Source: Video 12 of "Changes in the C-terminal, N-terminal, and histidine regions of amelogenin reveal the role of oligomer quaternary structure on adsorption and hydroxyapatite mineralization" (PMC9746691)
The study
The authors remove chosen residues from the tooth-enamel protein amelogenin (N-terminal charged residues, central histidines, or the C-terminus) and test how each change affects adsorption to hydroxyapatite and mineral formation. There are no cells; the proteins are recombinant, made in E. coli.

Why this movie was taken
It is one of a series comparing the full-length protein rpM179 with its variants at two concentrations. The supplement list gives this one as Delta (C-terminal residues A167 to D180 removed) at 125 ppm (125 µg/ml), the higher concentration. It is in situ atomic force microscopy of the (100) face of a single hydroxyapatite crystal, in 25 mM Tris buffer, pH 8.0, at ambient temperature. Single panel, no fluorescent marker; brighter presumably means higher surface, but no height scale is shown. Time zero is defined as injection of the protein solution into the liquid cell. The printed clock runs from 0 to 113.32 min over 46 frames. Scale bar 200 nm.

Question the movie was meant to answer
Does the crystal surface change over time in this protein solution, and if so, how much material is seen, in what form, and where?

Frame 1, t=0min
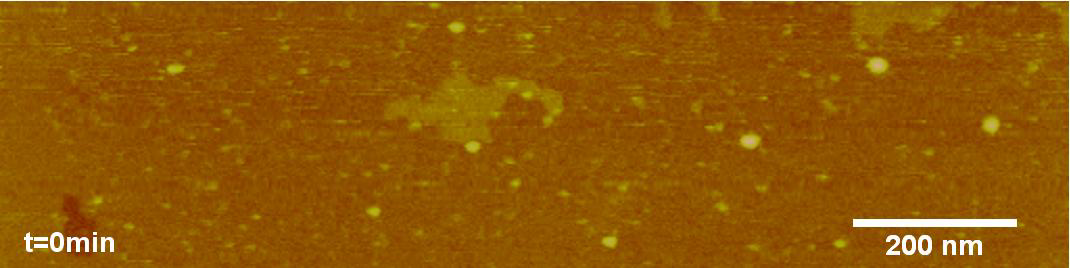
Amelogenin, the main protein of forming enamel, meets the mineral it helps organise: the (100) face of a hydroxyapatite crystal, a lattice of calcium, phosphate and hydroxide ions. In other work, amelogenin self-assembles into oligomers and larger nanospheres, and its charged, hydrophilic C-terminus is thought to help it bind apatite. In developing enamel, the protease MMP-20 trims that tail early. This variant lacks A167 to D180, so the experiment asks whether the rest of the protein can still adsorb, and whether it does so as single small particles, clusters or a film. The buffer as described contains no added calcium or phosphate, so adsorption is a likelier source of new material than crystal growth.

At injection, the crystal face is mostly bare and flat. A low, ragged island about 200 nm across is probably an atomic terrace, though a thin adsorbed patch is possible, and a small depression marks a pit or missing layer. Scattered particles, mostly about 10 nm wide with a few nearer 25 nm (tip broadening inflates widths), already sit on the terrace without obvious preference for the island edge. They could be first-arriving protein or pre-existing debris. Short streaks suggest some material is weakly held and moved by the tip.

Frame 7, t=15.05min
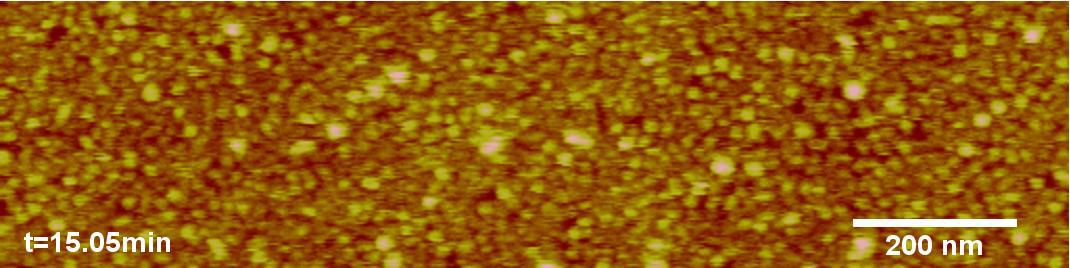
The truncated amelogenin adsorbs quickly, so at this concentration the crystal face can be covered without the C-terminal tail. The burst is caught within the 1.63 min scan: roughly two-fifths of the face is still as bare as at injection, while the rest carries crowded particles, probably because the protein arrived as the tip scanned across. By 3.93 min particles about 15–25 nm wide cover most of the crystal and the terrace can no longer be made out, leaving irregular bare gaps. These roughly halve by 6.35 min and keep shrinking more slowly, until by 15.05 min the granular layer is nearly continuous. The gaps that close last are concentrated in one broad patch of the face, so binding there was probably slower or looser.

Fast binding that slows as free sites run out suggests adsorption approaching saturation. The particles are probably oligomers, since single amelogenin molecules should be smaller, and the remaining N-terminal and central regions presumably hold them. A few taller particles stay in place across scans, so at least some are firmly bound; they may be larger assemblies or protein on protein. Nothing here indicates mineral growth.

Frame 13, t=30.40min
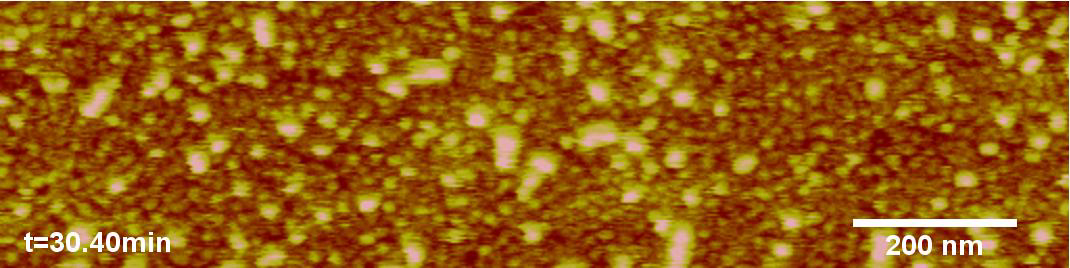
With the crystal face already covered, the truncated amelogenin now adds mainly on top of itself. The fine granular layer persists, while tall assemblies become more numerous and larger, from about 15 at 15.05 min to about 65 at 30.40 min. Some appear where no tall particle stood before and stay for at least 13 min. Others grow in place or gain neighbours, forming lumps up to about 50 nm long by 30.40 min. This build-up is gradual, unlike the initial burst, so the apparent saturation applied only to the first layer.

The first layer probably offers scattered anchoring sites where further oligomers bind through protein–protein contacts. In the companion movie of full-length rpM179 at the same concentration, the surface stays fine-grained at this stage, so losing the charged tail may favour the second tier. Tail loss is not required, though: one central-histidine variant (H2) already carries many tall assemblies by about 36 min. The lumps point in several directions, so tip dragging along one scan axis cannot explain them all, and they show no clear crystal alignment. A few smaller particles vanish between scans, suggesting weaker attachment. Mineral nucleation cannot be excluded from height alone, but rounded lumps without facets or steps fit protein better.

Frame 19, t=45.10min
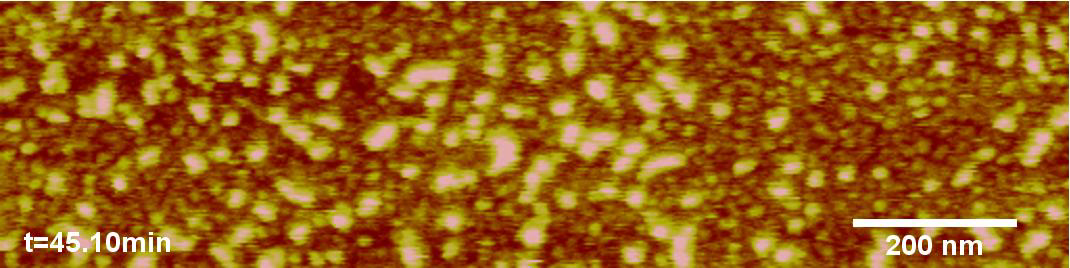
The truncated amelogenin keeps building a patchy second tier, now mainly by founding new assemblies rather than greatly enlarging old ones. Tall particles become clearly more numerous by 45.10 min, while many lumps from 30.40 min hold their positions and the longest stay near 50–60 nm. One new particle emerges on the granular layer around 35 min, gains height by 37.73 min and remains through 45.10 min, as expected if oligomers arrive from solution and bind firmly.

The assemblies also rearrange: one elongated lump gains a side arm by about 40 min, then resolves into adjoining peaks by 45.10 min. This suggests loosely joined subunits that attach and shift, although tip forces could contribute; a rigid crystal would be unlikely to do this, so protein remains the better reading than mineral. Build-up is uneven, with a broad stretch of the face still mostly fine-grained, probably reflecting differences in the first layer's anchoring sites. Darker gaps between lumps need not mean desorption, since height contrast is relative to tall neighbours.

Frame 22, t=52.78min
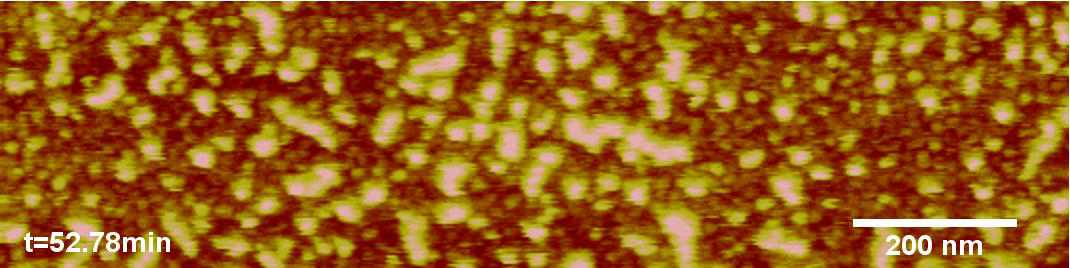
The truncated amelogenin assemblies now grow mainly by joining neighbours, a shift from the founding of new particles up to 45.10 min. In the middle of the crystal face, a trio of particles, a nearby pair and an elongated lump start out mostly separate. The trio closes up by 50.42 min as the pair meets the lump, and by 52.78 min all are linked in an irregular chain about 150 nm long, well beyond the earlier 50–60 nm limit. Isolated particles beside it keep roughly their size, so a blunter tip is unlikely to explain the fusion.

The members barely move while their gaps fill, so oligomers arriving from solution probably bridge them, perhaps through protein–protein contacts; small shifts of bound protein could contribute. Elsewhere, another row of peaks becomes a straighter bar, while a curved central lump becomes more compact, so remodelling continues. The long assemblies still point different ways, giving no sign that the crystal lattice directs them, and the sparse region remains mostly fine-grained.

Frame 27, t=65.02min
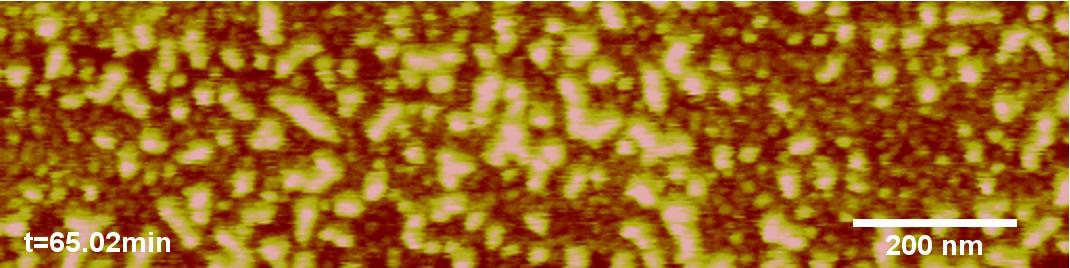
The truncated amelogenin assemblies keep joining neighbours, and the links now produce bent and branched shapes. Above the left end of the mid-face chain, a single particle touches it by 57.53 min and merges into a continuous arm by 60.07 min, making an L that persists. Beside it, stacked particles fuse into short rods by about 60 min. A compact block absorbs a neighbour by 62.58 min, and by 65.02 min it contacts other lumps in a branched cluster roughly 130–140 nm across. A small particle between these two groups stays separate, which argues against tip broadening.

Oligomers probably bridge close neighbours in whatever direction they lie, with small shifts helping. Joining is not all permanent: the 150 nm chain already gives way by 55.17 min, one scan after it formed, and the narrow break is still there beyond the L at 65.02 min. The break is a lowered neck rather than a gap down to the granular layer at first, so some links are probably weak or tip-disturbed. The sparse region remains largely fine-grained, although a bar and an arch have formed near its edge. Rounded, branching outlines still favour protein over faceted mineral.

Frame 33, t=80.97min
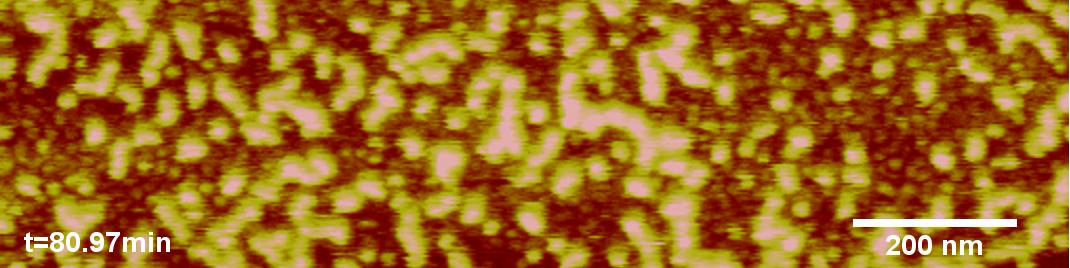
The truncated amelogenin assemblies are becoming a network of worm-like, branched strands, mostly by linking existing particles. The break beyond the L closes by 67.65 min and stays closed, but in the same scan the L's own corner thins to a low neck. The corner is only full again by about 75 min, giving a continuous bent strand about 200 nm along its contour. The stretch between the two joints thus seems to trade one partner for the other before holding both. To its left, separate particles join into a curved strand about 70 nm long by 70.13 min. A nearby rod of about 90–100 nm gains a side arm at one end by 72.48 min, then bends and remains branched at 80.97 min. Rod flexing and repair of a gap fit loosely linked oligomers better than rigid mineral.

Joining still competes with rearrangement: the branched cluster forms an arch, yet by about 77.5 min its lower neighbour has separated again. Bound oligomers probably shift or exchange contacts while new protein fills gaps, although the tip may contribute. The strands still share no orientation, giving no sign of lattice guidance. The sparse region gains some separate tall particles but remains mostly fine-grained, so growth stays concentrated where assemblies were already crowded.

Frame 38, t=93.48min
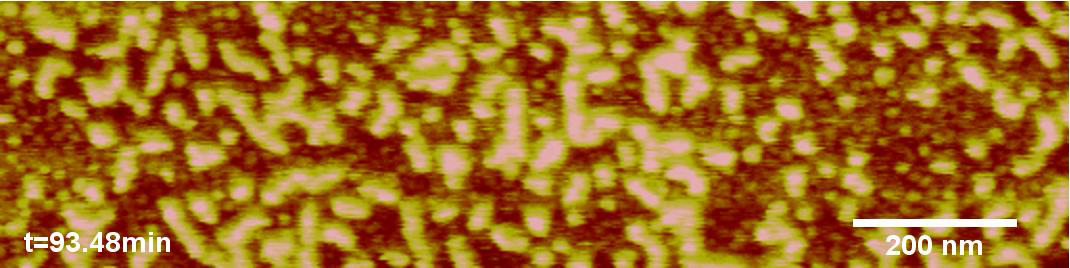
The truncated amelogenin network is now reorganising more than it is expanding, with links opening and re-forming along existing strands. The L-shaped strand loosens at its corner around 83–86 min, as it did near 70 min, and reconnects by 88.25 min. At 93.48 min the corner holds, but the joint beyond it, closed since 67.65 min, has narrowed to a low neck again. The same two joints are giving way repeatedly, probably because contacts between oligomers there are weak, although the tip may help. Meanwhile its upright arm links to particles above, reaching about 140 nm by 90.72–93.48 min. To the left, a bent, branched assembly becomes a straighter diagonal rod of roughly 100 nm beside an X-shaped cluster.

Protein still appears to arrive slowly: below the L, one small particle is barely above the layer at 83–86 min, clear by 88.25 min and persists without enlarging much. Nearby isolated lumps mostly hold position, so anchoring to the layer beneath seems firmer than the links between neighbours. The sparse region remains mostly fine-grained, and strands still share no direction, so neither lattice guidance nor faceted mineral growth is evident.

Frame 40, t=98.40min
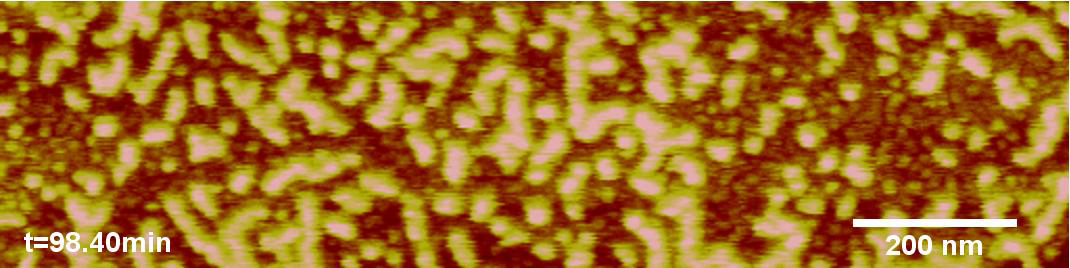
The truncated amelogenin strands are exchanging partners, with little net expansion. The roughly 100 nm diagonal rod splits in its upper third by 95.93 min, and its lower piece connects instead to the neighbouring X-shaped cluster. By 98.40 min that bridge has opened, the lower piece again touches the upper fragment through a narrow neck, and the former X is a thick, bent strand. The pieces stay close to their original positions, so oligomers probably remain anchored to the layer below while weaker lateral contacts break and re-form; tip forces may help.

The L shows the same looseness: its corner stays closed, but the joint beyond it remains a low neck through 98.40 min, leaving the branched far end nearly detached. Left of the L, an upright rod links with an adjacent particle into a hook by 98.40 min. In the sparse region, a lump that has stood tall for many scans joins a small particle beside it, which has been gaining height since about 90 min, to make a rod about 50 nm long. Some protein therefore probably still accumulates there, although the surroundings stay fine-grained.

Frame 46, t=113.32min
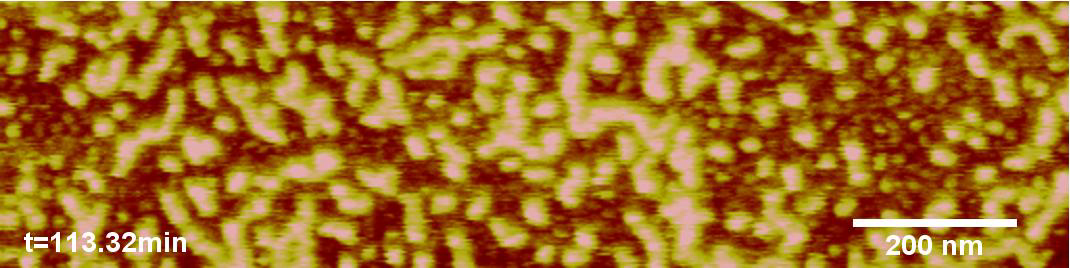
The truncated amelogenin network makes its longest connection yet while remodelling elsewhere. The narrowed joint beyond the L's corner fills again by 100.95 min, its branched far end resolves into a smooth arc by 103.45 min, and the arc meets the upright strand below it. This makes a bent, nearly continuous strand about 350 nm along its contour that persists to 113.32 min, though with shallow, shifting necks. The split diagonal rod also rejoins by 100.95 min and keeps a length of about 110 nm. On the far left, three neighbouring particles form a sinuous strand of roughly 110–130 nm, the last join appearing only in the final scan. These links follow existing particles, so oligomers probably bridge gaps or shift slightly.

Losses accompany these gains: a neighbouring diagonal rod of about 75 nm shrinks to short lumps after 105.83 min, the rod in the sparse region loses its smaller end by 113.32 min, and the arch left of the L breaks into particles above a compact lump. The thick bent strand stays joined but changes its kinks and forked end, as loosely linked protein would.

Over the movie, rapid first-layer adsorption gave way to slow, patchy assembly on top. The sparse region remains mostly fine-grained, without shared strand orientation or facets to indicate mineral growth. In the companion movies at this concentration, full-length rpM179 builds no such network, but the H2 histidine variant builds a denser one, so tail loss is one route to it rather than the only one.

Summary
Truncated amelogenin, lacking its C-terminal tail, bound apatite in two stages. At 0 min the crystal face was mostly bare, with scattered particles. By 3.93 min particles about 15–25 nm wide, probably oligomers, covered most of it and hid the terrace, and by about 15 min the granular layer was nearly continuous. The remaining N-terminal and central regions presumably provided the binding.

Taller assemblies then accumulated slowly on this layer, probably through protein–protein contacts. They were mostly separate lumps up to about 50 nm long at 30.40 min, and about twice as numerous by 45.10 min. From about 50 min neighbours joined into chains, then into bent and branched strands by 65.02 min. Joints opened and re-formed from about 55 min onward, and after about 80 min this remodelling outpaced a slower expansion. Many pieces held position, suggesting anchoring firmer than lateral links. One strand still reached about 350 nm along its contour by 103–113 min. Part of the face gained only scattered tall particles and short rods, and stayed mostly fine-grained.

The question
Yes, the surface changes greatly. Material goes from scattered particles (0 min) to a nearly continuous granular layer (15.05 min), then taller lumps (30.40 min), branched strands (65.02 min) and a patchy network (93.48 and 113.32 min). The first layer spans the imaged face; the second tier is uneven, without shared orientation. The area of the tallest material rises from about 2% of the face at 30.40 min to 8% at 80.97 min and 10% at 113.32 min, a relative index only.

Without a height scale, thickness and mass cannot be measured, and dark gaps need not be bare crystal. Protein is the likeliest material, but height alone cannot exclude some mineral. The companion movies help. At one-eighth of the concentration (15.6 ppm), this variant forms only scattered small particles and clusters on still-visible terraces after two hours, so both the continuous layer and the tall second tier depend on concentration. At 125 ppm, full-length rpM179 and the N-terminal variant (SEKR) stay granular without a tall tier. The H2 histidine variant makes a denser worm-like network, and H8 makes tall, mostly separate particles. Losing the tail therefore probably permits stacking, but removing central histidines does so too.

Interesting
1. Strands lengthen far more than they widen, staying roughly 20–30 nm across, and the H2 variant makes strands of similar look. Oligomers may prefer end-to-end contacts, or the tip may limit apparent width. The pattern is fairly clear, the mechanism uncertain. Calibrated heights, sharper tips and cryo-EM of detached strands could test it.

2. Strands break and reconnect while their pieces stay nearly in place, and the same joints fail repeatedly. The L's corner loosened near 70 min and again around 83–86 min; the joint beyond it was low from 55 to 65 min, closed by 67.65 min, low again at 93–98 min and closed by 100.95 min. Contacts may be weak and reversible, letting an assembly be corrected. Confidence is moderate, because the tip could contribute and most openings were lowered necks rather than full gaps. Varying imaging force, leaving areas unscanned, or rinsing with protein-free buffer would help.

3. The second tier stays sparse on part of the crystal although the first layer covers it. That patch is also among the last where first-layer gaps closed, at about 6–12 min, a weak but consistent match across the face. First-layer protein there may be packed more loosely or held differently, offering fewer anchoring sites; the early terrace gives no obvious match. The unevenness is clear, its cause speculative. Repeat crystals, early step maps registered to later assemblies, and labelled protein added after the first layer forms could test it.

